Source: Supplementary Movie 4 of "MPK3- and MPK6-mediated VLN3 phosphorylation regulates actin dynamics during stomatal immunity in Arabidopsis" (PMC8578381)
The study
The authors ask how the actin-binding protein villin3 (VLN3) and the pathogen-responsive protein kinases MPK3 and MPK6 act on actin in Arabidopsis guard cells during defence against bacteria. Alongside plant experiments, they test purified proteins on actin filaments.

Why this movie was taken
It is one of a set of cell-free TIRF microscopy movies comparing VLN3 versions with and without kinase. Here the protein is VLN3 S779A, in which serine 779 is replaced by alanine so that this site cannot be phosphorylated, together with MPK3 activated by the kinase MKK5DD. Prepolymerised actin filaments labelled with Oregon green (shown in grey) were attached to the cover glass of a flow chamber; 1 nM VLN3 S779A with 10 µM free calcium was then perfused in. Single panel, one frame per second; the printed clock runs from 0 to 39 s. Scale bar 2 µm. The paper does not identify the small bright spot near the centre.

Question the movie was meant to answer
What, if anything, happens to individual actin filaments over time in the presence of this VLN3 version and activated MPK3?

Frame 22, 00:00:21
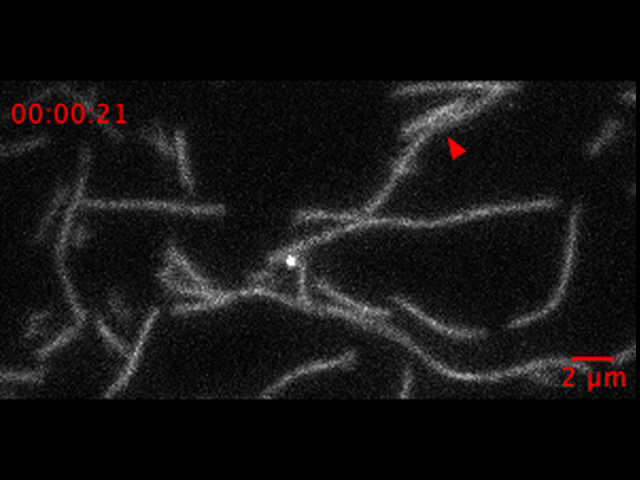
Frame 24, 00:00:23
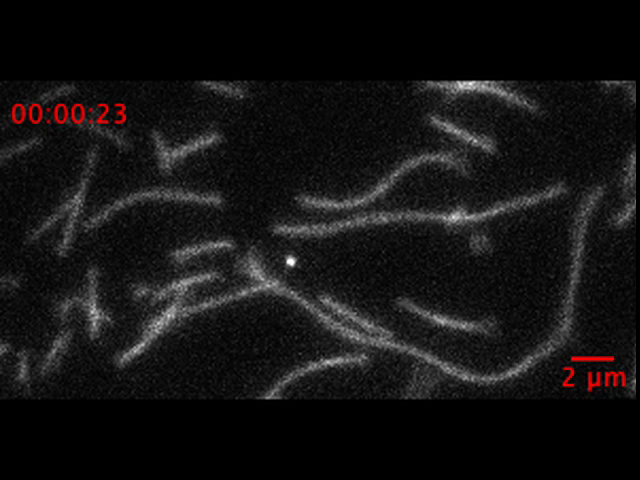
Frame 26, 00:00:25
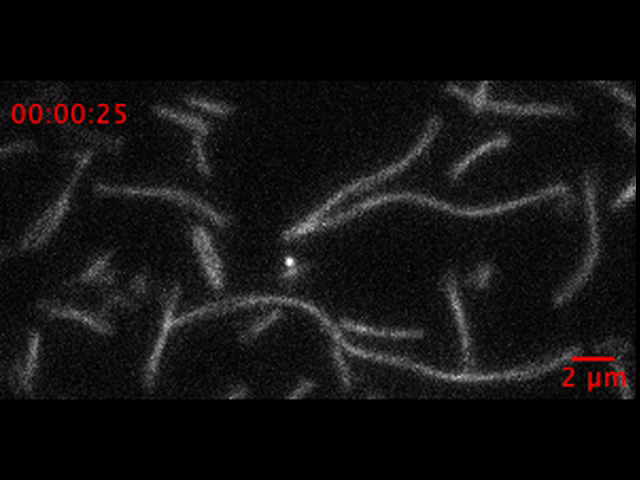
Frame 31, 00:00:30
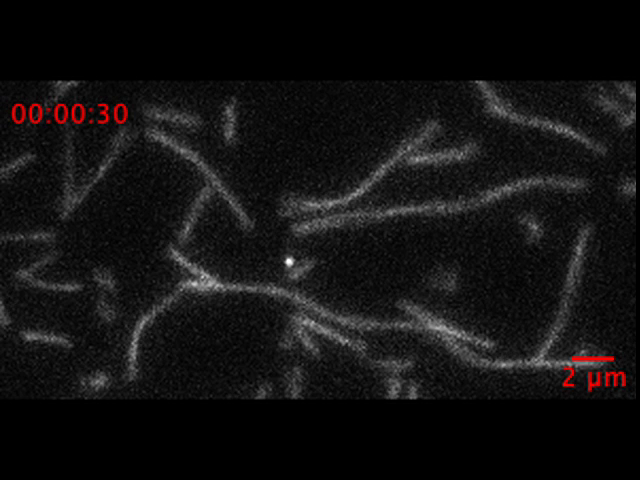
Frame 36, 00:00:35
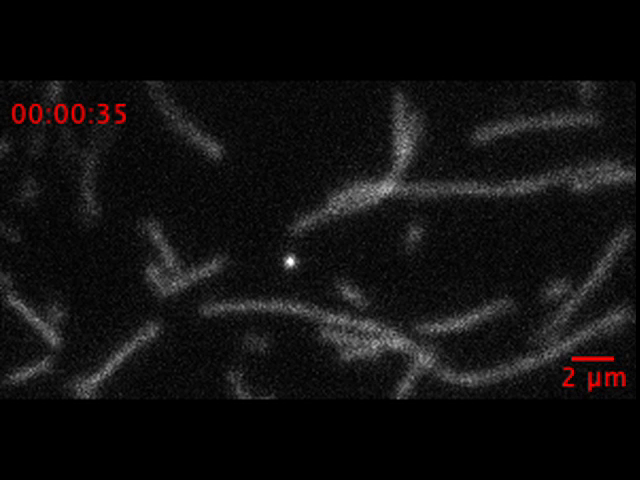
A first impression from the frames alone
A strand of about 3 µm keeps meeting the freshly cut end at sharp, changing angles. Frames: after the probable second cut, a strand of about 3 µm touches the new tip at 24 s and lies roughly a micrometre off at 25–26 s. It meets the tip again at 27–28 s, lies next to it at 30 s and forms a tight V with it at 31–32 s. Its length plus 8.5–9 µm is close to the 12 µm parent. Earlier notes treated these contacts one by one as chance; together they suggest that the fragment stays near its former partner and re-contacts it as if on a loose hinge. Inference: VLN3 left on the cut end might weakly hold or recapture the other piece through a second actin-binding site. Slow diffusion in a shallow layer near the glass could give the same result, and strand identity is not proven because it separates at 25–26 s.

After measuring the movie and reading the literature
A neighbouring strand bumps a cut filament end
In one event, a short actin strand touches a freshly cut filament end repeatedly, but it already lay beside the filament before the cut, so it is probably a neighbour and not the lost piece; whether it touches more often than chance is not settled.

When villin cuts an actin filament, do the two pieces stay loosely joined? The first reader saw a strand of about 3 µm meet a fresh cut end several times and suggested it was the lost piece, held by villin. The decisive tests (two-colour filaments, labelled villin, laser cuts without villin) cannot be run on these movies, and one test that could be run came out against pure chance.

The contacts are real in this one event. The strand keeps a length of 2.8-3.5 µm and lies within 0.5 µm of the tip in 6 of 11 frames from 24 to 34 s, or 5-7 allowing for reading error. Between contacts it moves 1.5-2.5 µm away, farther than first noted.

The parentage is probably wrong. At 20 s, before the break is complete, three separate lines already lie side by side at the site. At 22 s the severed upper piece, about 4.1 µm, is visible apart from the short strand. Matching each line to itself across the break needs the smaller shifts and nearly constant lengths, and reading error does not change that. Length alone cannot decide. Identity at one frame per second remains an inference.

Is villin needed for such contacts? In the control without VLN3, the one pair examined makes a V with a filament tip in two frames, parts and touches again. That shows the pattern can occur without villin. It does not show equal rates: contact there is 3 of 11 frames.

Three measurements speak against pure chance. A free-rod simulation gives six or more contacts in 1.2-2.5% of runs. Shuffling the frame order gives them in 2.7%, while the control pair matches its shuffle exactly (3 seen, 3.0 expected). The strand's displacement also grows somewhat more slowly than free diffusion by 8 s. The pair was chosen afterwards from a crowded field, so I treat this as a hint of weak attraction, not of a hinge. An attempt to measure other filaments automatically failed.

The paper counts breaks and lengths only; Figure 4d shows the break but not the later contacts, and Supplementary Figures 6 and 7 do not address them. Its imaging buffer contains methylcellulose, known to slow actin diffusion and bundle filaments without a bundling protein.

The likeliest account is a neighbour present before the cut (80%), lingering by chance or by weak attraction. Why it lingers is untested. A villin hinge between former partners is unlikely (about 4%).

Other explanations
(a) Strand is the severed partner, held or recaptured by VLN3: about 4%. For: contact excess over both nulls; 8.9+3.1 = 12.0 µm is near 12.2-12.5. Against: strand present before the cut; the other piece (4.1 µm, sum 13.0) fits better by position; 2-2.5 µm gap for two frames; VLN3 not labelled. (b) Strand is the severed partner but merely diffuses: about 6%. Needs the costlier swap at 21-22 s. (c) Different filaments at different times: about 10%. Against: steady length 2.8-3.5 µm; not excluded at 1 frame/s. Within the best explanation: pure chance about half; weak attraction to a neighbour from methylcellulose or VLN3 bundling about half. For attraction: strand parallel to the filament at 20 s and again at 33 s, the contact excess, 1% methylcellulose in the 2x buffer. Bundling of S779A in bulk (Supplementary Fig. 7b) was tested at 1 µM with EGTA, not at 1 nM with calcium.

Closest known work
PMC2443286 (opened at keyword passages) is the nearest opened: methylcellulose slows diffusion and above about 0.2% bundles actin with no bundling protein. Same: viscous methylcellulose, filaments lying together. Differs: 9.5 µM bulk gels, no severing, no single-end tracking. Left as new: only one unexplained run of contacts, too little to claim. PMC8578381 (opened): same movie, counts breaks only. PMC9252579 (title and abstract only): model in which severed oligomers re-anneal to free ends; not a hinge. PMC12674126 (title and abstract only): villin caps the barbed end and its headpiece is another actin contact; makes a second contact conceivable, shows no tethering.

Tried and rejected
Automatic segmentation to measure other isolated short filaments in all six TIRF movies failed (0.1-0.3 usable filaments per frame, 0-1 steps per movie); no claim rests on it, and a contact rate per condition is missing. Length bookkeeping was rejected as a test of parentage: both short pieces roughly fit and the parent may leave the crop. The contact excess (1.2-2.5% simulated, 2.7% shuffled) was not accepted as evidence for tethering because the pair was selected afterwards, the simulation ignores neighbours, and the shuffle ignores persistence between frames; it is kept as a measurement against pure chance. The Movie 1 pair does not reproduce the excess (P 0.70), so it only shows that V-contact and re-contact can happen without VLN3. Timing and drift artefacts rejected.

